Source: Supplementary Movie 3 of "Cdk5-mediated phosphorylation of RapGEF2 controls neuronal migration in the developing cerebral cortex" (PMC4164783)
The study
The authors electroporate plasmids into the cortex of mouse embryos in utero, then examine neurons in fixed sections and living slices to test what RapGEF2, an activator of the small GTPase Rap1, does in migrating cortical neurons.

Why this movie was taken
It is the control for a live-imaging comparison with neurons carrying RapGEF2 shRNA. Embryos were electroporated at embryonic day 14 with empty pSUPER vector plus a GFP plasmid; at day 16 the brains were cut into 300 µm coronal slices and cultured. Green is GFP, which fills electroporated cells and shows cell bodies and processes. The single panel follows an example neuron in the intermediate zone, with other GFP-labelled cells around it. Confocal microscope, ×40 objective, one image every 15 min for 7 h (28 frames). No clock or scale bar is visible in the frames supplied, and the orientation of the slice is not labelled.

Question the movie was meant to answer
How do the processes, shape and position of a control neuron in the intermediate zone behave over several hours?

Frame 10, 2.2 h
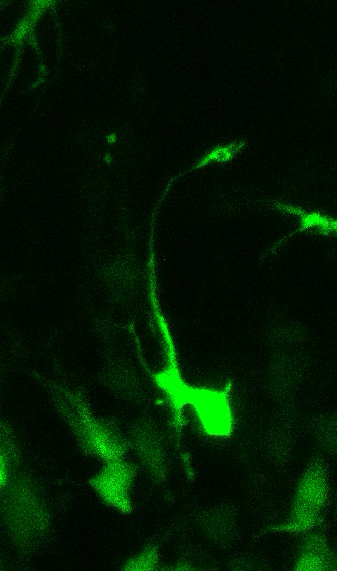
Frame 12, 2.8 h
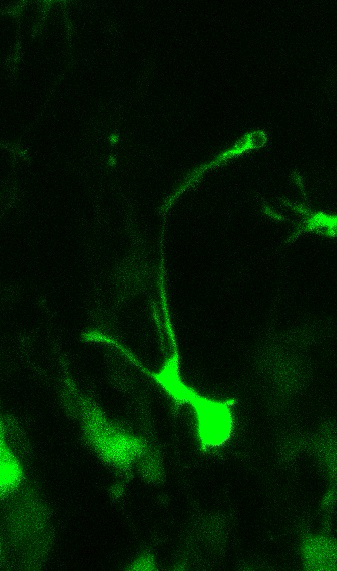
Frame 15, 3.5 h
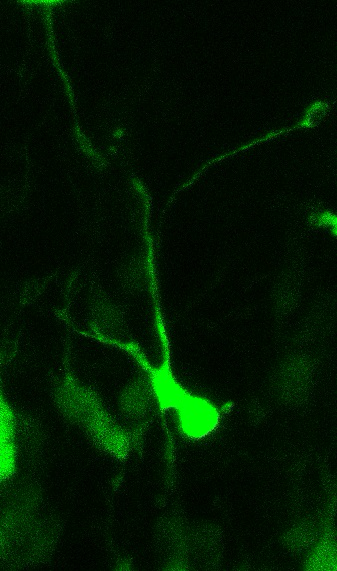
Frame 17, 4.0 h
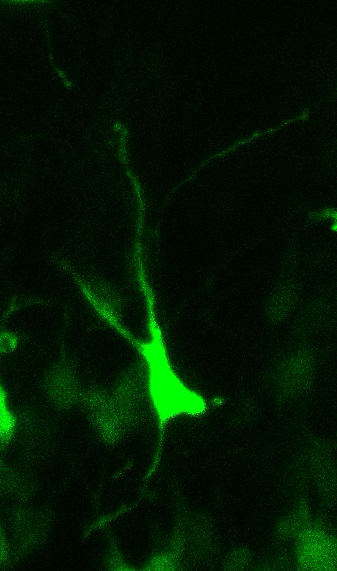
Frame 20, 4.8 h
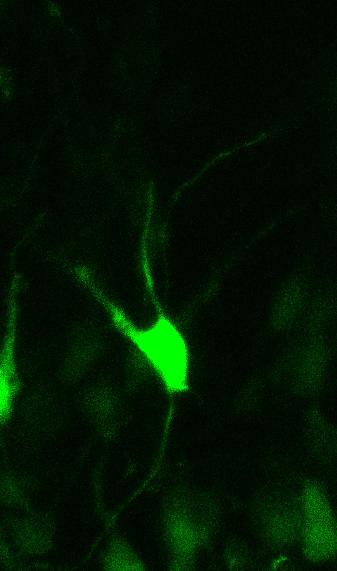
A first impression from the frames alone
The bipolar axis forms through the swelling first, with the soma hanging to one side; the soma then moves onto it. Seen: at 3.5 h the main shaft, the swelling and the new opposite process form one nearly straight line, and the round soma is attached laterally by a short neck. The base of the opposite process then stays nearly still through 4.2 h, while the body shifts sideways and forward until it sits between the two processes. The process therefore becomes 'trailing' because the soma moves past its base; it did not sprout from the rear. Established: the centrosome often sits in the dilation ahead of the nucleus. Inference: the front-rear axis may be organised around the swelling, or along an unseen radial fibre, with the nucleus fitted in afterwards. The notes mention the soma passing the base, but not that a collinear two-process axis bypassed the soma beforehand.

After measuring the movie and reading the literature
Soma moves onto an axis already laid out
In one migrating mouse brain neuron, a front process and a rear process lined up on a swelling beside the cell body, and over the next 45 minutes or so the cell body shifted sideways and forward to lie between them.

This rests on one control neuron. The tests that would settle cause, z-stacks with labelled nucleus, centrosome and radial fibres, cannot be run on these files.

A cortical neuron leaving its multipolar phase must acquire a front and a rear. Did this cell's rear process grow from the rear, or become the rear because the cell body moved?

The pixels support the second, with corrections. From 1.75 to 3.5 h the soma hangs beside a swollen pole from which nearly all major processes arise. At 3.5 h the main shaft and an opposite process leave this pole 177 degrees apart, and the body's mean offset from the line joining their bases is 22 px, about 4 um. It falls to 12, 9, 2.5 and about zero in the next hour. Distance between a spur on the soma's far side and the process base, which stage drift cannot alter, falls from 56 to 17 px. The process is continuous and clear of background on both sides from 3.5 h onward.

Several measurements go against the original claim. The base slides down and then jumps about 14 px towards the soma. The two processes become less straight, 152 degrees, as the soma arrives. An earlier opposite process from the same pole, at 2.0-2.25 h, had the soma equally off-axis and vanished by 3.0 h without the soma moving in. So a line does not by itself bring the soma: it did so after one of two lines. The constant element is the pole.

My best explanation, about 55%, is that this pole is the early leading swelling and the soma is drawn into it, as in nucleokinesis. GFP saturates the body, so nucleus and centrosome are inferred. A hidden radial fibre may set the line; the paper shows a fixed bipolar neuron beside such fibres. Overlap in depth is not excluded.

No repeat was found: 0 of 3 movies opened, of which one resolves single cells. In it, 0 of 2 knockdown cells show the order, judged by eye; one is already bipolar when first sharp. Nothing here ties the step to RapGEF2.

The source paper prints this cell in Fig. 3a: at 03:45 the lateral soma with both processes arrowed, at 04:30 the soma between them. Its text mentions only eventual acquisition of a leading process. The nearest result I opened is the hippocampal climbing mode, where somata move to a branch point; cortical reviews describe processes preceding bipolar migration. What remains new is small: one neocortical cell whose front-born process became trailing. Key primary papers were not read.

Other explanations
(a) An unseen radial fibre sets the line and the soma is pulled to it. For: straight processes along the image's long axis; Supplementary Fig. 9b shows a bipolar migrating neuron associated with nestin fibres in fixed tissue. Against: no fibre label here. About 25%; compatible with the main reading.
(b) Projection: the process arises from the soma's rear at another depth. For: no z data; Methods do not say plane or projection. Against: base continuous with the pole at frames 14-17 and about 50 px from the spur. About 10%.
(c) The soma rounds up and its rear contracts, carrying the process base passively. For: base jumps about 14 px towards the soma at frame 18 and the slide before it. Against: spur and body shift more than the base. About 7% alone; probably contributes.
(d) Stage drift or focus change: drift rejected by the within-cell spur-base distance.
(e) A neighbour's process: about 3%; it stays joined to the cell and clear of background at frames 15-19.

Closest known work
Nearest opened: PMC4408843 (passages), hippocampal 'climbing mode': the soma moves up to the first branching point of the leading process and one branch becomes the new leading process. Same: soma moves to a branch-bearing point. Different: hippocampus, and no opposite process from that point becoming trailing in the passages read. Left as new: that order, in one neocortical cell.
PMC4389351 (opened): multipolar cortical neurons extend an axon-like process, usually tangential; remaining processes become the leading process; the centrosome follows the dominant process. Same: process arrangement precedes bipolar migration. Different: no soma bypassed by a straight two-process line in the passages read.
PMC4231986 (opened, passages): the axon starts from a ventricle- or horizontally oriented process near the centrosome, then the centrosome turns to the pia. Same: a ventral process near the centrosome is expected. Different: no soma displacement described.
PMC5472699 (opened, passages): general account.
PMC8353494 (abstract only): dilation needed for centrosome and nuclear movement.
Primary papers (Sakakibara 2014, Hatanaka and Yamauchi 2013) not read.

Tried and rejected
Whole-frame registration: cells move independently, so not stage drift. Debris specks as fiducials: rough only, lost after frame 19. Largest inscribed circle as soma position: jumps between pole and soma at frame 16; replaced by body offset and spur mark. One-sided background for process continuity: contaminated by a dim cell at frame 15; replaced by both sides. Neighbouring cells in Movie 3 as further cases: an out-of-focus cell at lower left has side processes at its top with the soma below, but it is too blurred to measure and was not counted. Searches for an off-axis soma or a front-born trailing process found no direct report; titles and abstracts of open papers only.

